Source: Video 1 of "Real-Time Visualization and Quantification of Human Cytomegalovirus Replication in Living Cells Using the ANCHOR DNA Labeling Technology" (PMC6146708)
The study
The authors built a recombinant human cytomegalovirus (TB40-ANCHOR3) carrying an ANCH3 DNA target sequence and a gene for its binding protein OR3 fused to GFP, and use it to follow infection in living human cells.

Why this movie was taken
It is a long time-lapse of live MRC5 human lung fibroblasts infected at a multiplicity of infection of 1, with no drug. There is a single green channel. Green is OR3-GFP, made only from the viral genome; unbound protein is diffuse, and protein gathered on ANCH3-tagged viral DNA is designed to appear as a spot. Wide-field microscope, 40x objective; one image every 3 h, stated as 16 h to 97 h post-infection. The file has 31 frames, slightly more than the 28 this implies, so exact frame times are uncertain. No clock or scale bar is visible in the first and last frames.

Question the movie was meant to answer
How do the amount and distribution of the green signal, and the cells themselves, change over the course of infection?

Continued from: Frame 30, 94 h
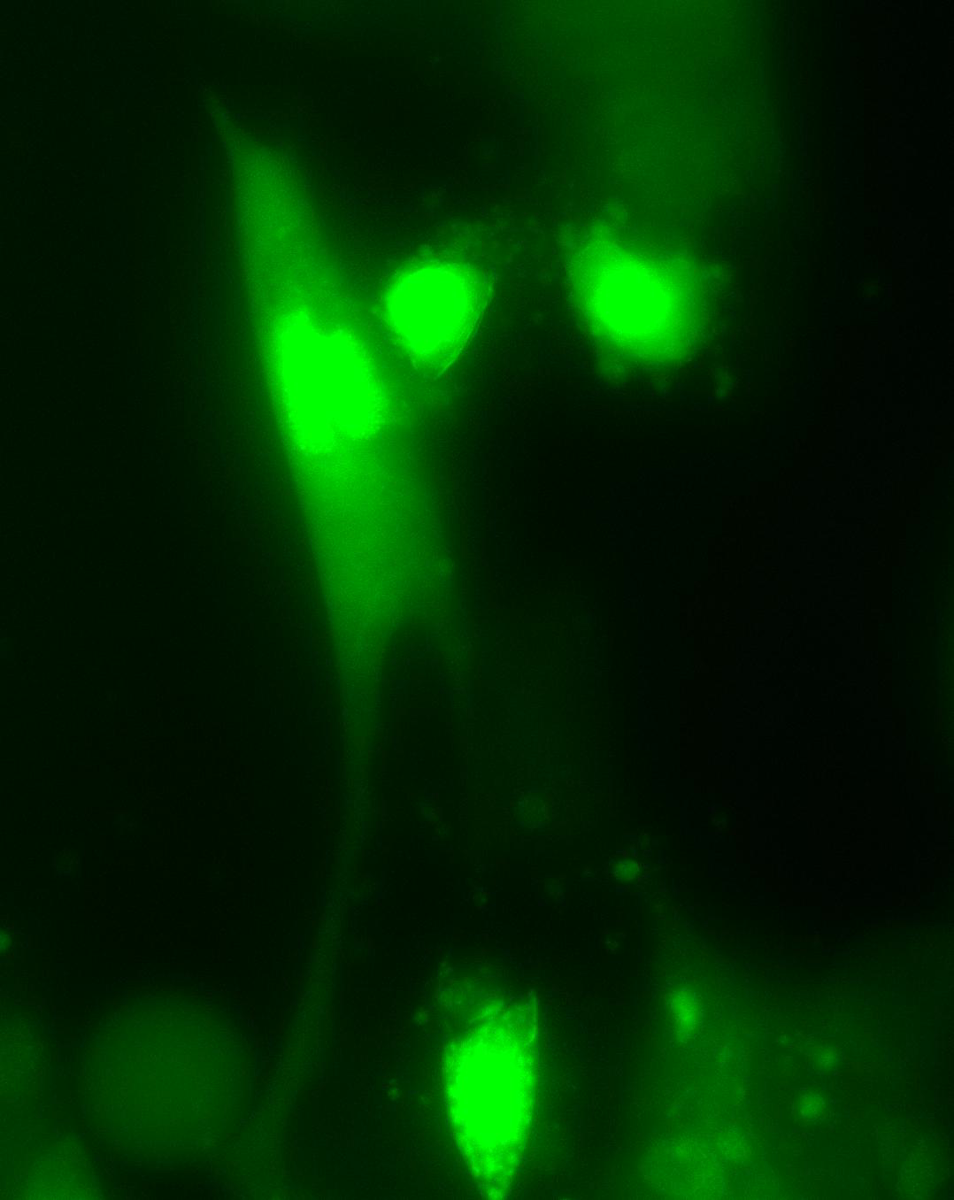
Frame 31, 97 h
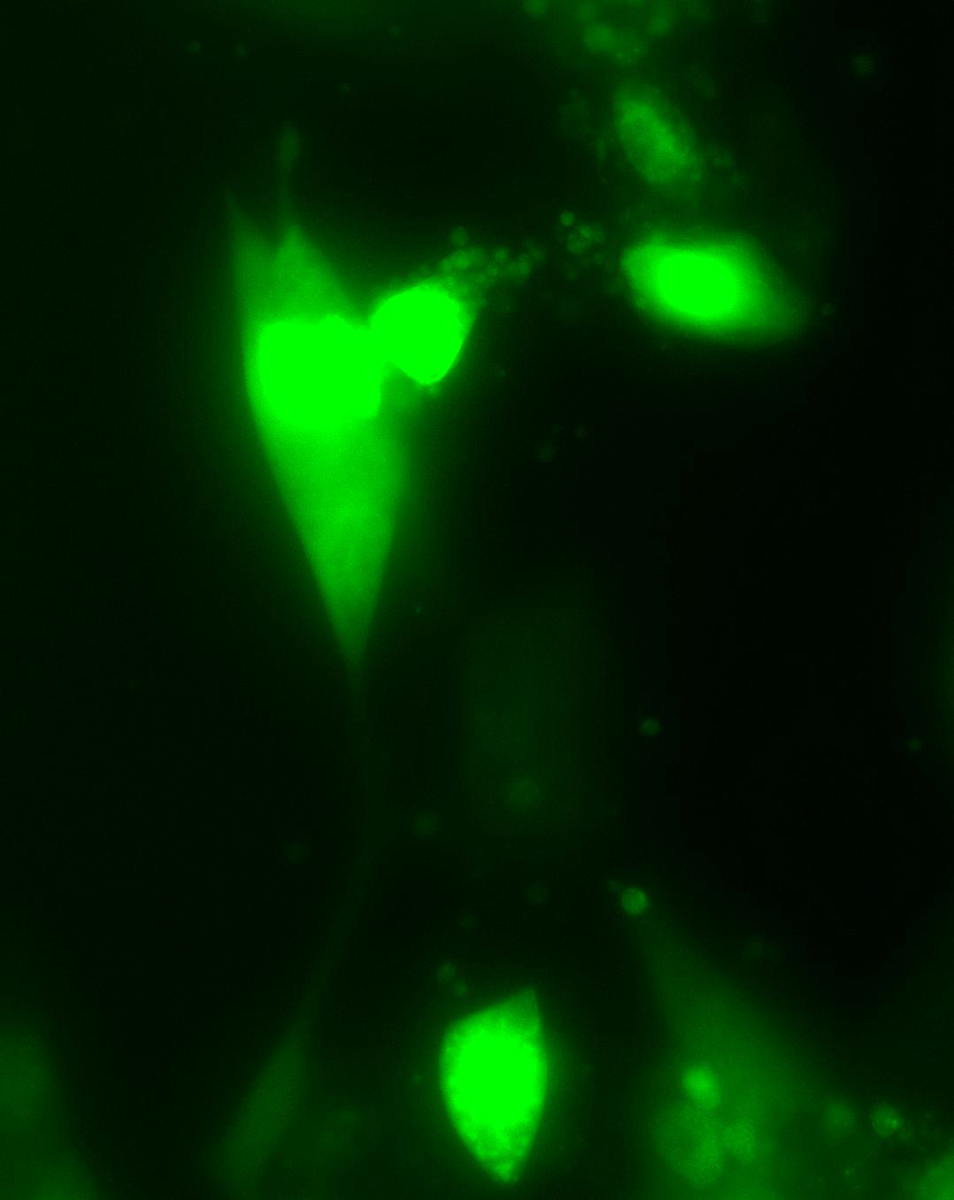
Another infected fibroblast has probably collapsed: the dim cell that was still spread above the two compact bodies at 94 h is gone, and a small oval body packed with OR3-GFP lies there among vesicles and fragments. The central fibroblast is contracting further, probably as late infection weakens its adhesions. Its body shortens into a wedge, the lower process thins to a faint thread leading to a remnant still attached below, and its upper end splits into two points. Its cytoplasm brightens by about two fifths as the outline shrinks by about a fifth, as expected if the cell thickens. Its fused-looking OR3-GFP mass becomes wider and shorter, which fits rounding, though saturation inflates its edges.

The two earlier collapsed bodies lose most of their blebs and become smoother, one touching or overlapping the central cell and trailing small vesicles. Blebs may have been shed or retracted. Both retain OR3-GFP, but that does not show whether they have lysed, and their death remains unproven. The smooth disc is gone, fitting a floating cell, while a spread cell at lower right persists.

Overall, diffuse expression gave way to paired, growing, joining compartments, then contraction and fragmentation, with cells out of step. Virus release itself was never visible.

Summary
Human cytomegalovirus delivers its genome to the fibroblast nucleus, where viral transcription produces OR3-GFP. Free protein fills the cell, while protein bound to ANCH3 marks places where viral DNA gathers. At 16 h no infected cell was detectable. Diffuse OR3-GFP appeared at about 19-21 h and became widespread but unequal by 35 h, while cells contracted, re-spread and moved. Two faint OR3-GFP dots showed in the central fibroblast at 40 h and were distinct bodies by 46 h, probably replication compartments in one nucleus. They changed little until about 54 h, expanded most visibly from 62 to 67 h, touched at 81 h and formed one granular, bilobed mass by 86-89 h, as expected if accumulating viral DNA filled the nucleus. The right-hand cell's dots appeared at about the same time but grew into a smaller, dimmer body. At 92 h some lower fibroblasts collapsed into compact, blebbed bodies and fragments, followed by the middle and right-hand cells at 94 h and an upper cell at 97 h. The central cell contracted by 97 h but kept its OR3-GFP. Whether the collapsed cells died, and whether they released virus, was not visible.

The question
The movie answers this partly. The sequence is clear: no labelled cells at 16 h, diffuse OR3-GFP at 35 h, two granular bodies at 67 h, a joined mass at 89 h, and contracted, very bright cells with fragments at 97 h. OR3-GFP therefore rises overall and becomes concentrated, while the cells lose their spread shape. The central cell's total OR3-GFP, summed while it was largely isolated, rose about sixfold from 30 to 51 h, more than thickness alone should give. Its late brightening is different: from 92 to 97 h the total hardly changed as the cell shrank, so this is mainly concentration, although saturation makes the total a lower limit. Without a nuclear marker or a DNA measurement, the compartments are inferred, and their start cannot be dated more closely than about 40 h, when dots first became detectable. One cell was followed well; most others moved, overlapped or were lost. There is no uninfected control for the late collapse.

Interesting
First, the central cell's paired bodies stayed separate for about 40 h, even as they turned from lengthwise to crosswise at 62-65 h, then joined. This could mean that nuclear structure keeps the compartments apart until they fill the space; their joining is likely, but overlap remains possible. In other work, cytomegalovirus pre-replication foci are liquid and fuse, but compartments become less fluid by 48 h [PMC8924372], which might also delay joining. Confocal stacks with a nuclear-envelope marker and a viral polymerase-factor label such as UL44 would test it.

Second, neighbouring fibroblasts diverged: the right-hand cell's dots appeared at about the same time as the central cell's, but its compartment stayed smaller, yet that cell collapsed before the central one. Collapse may not depend simply on compartment size. I am fairly sure of the slower growth, less so of which cell became which collapsed body. Tracking many cells with a membrane marker, with and without a viral polymerase inhibitor, would test it.

Third, several fibroblasts collapsed within about three intervals, still holding OR3-GFP. The study's authors describe similar blebbing in their faster movies as lysis; there a fibroblast contracts within about half an hour and keeps most of its label for about two hours. Here the collapse could be that shared late stage, death signals passing between neighbours, or light or culture stress; I cannot choose. Caspase and membrane-integrity dyes, mock-infected cells and reduced illumination would separate these.

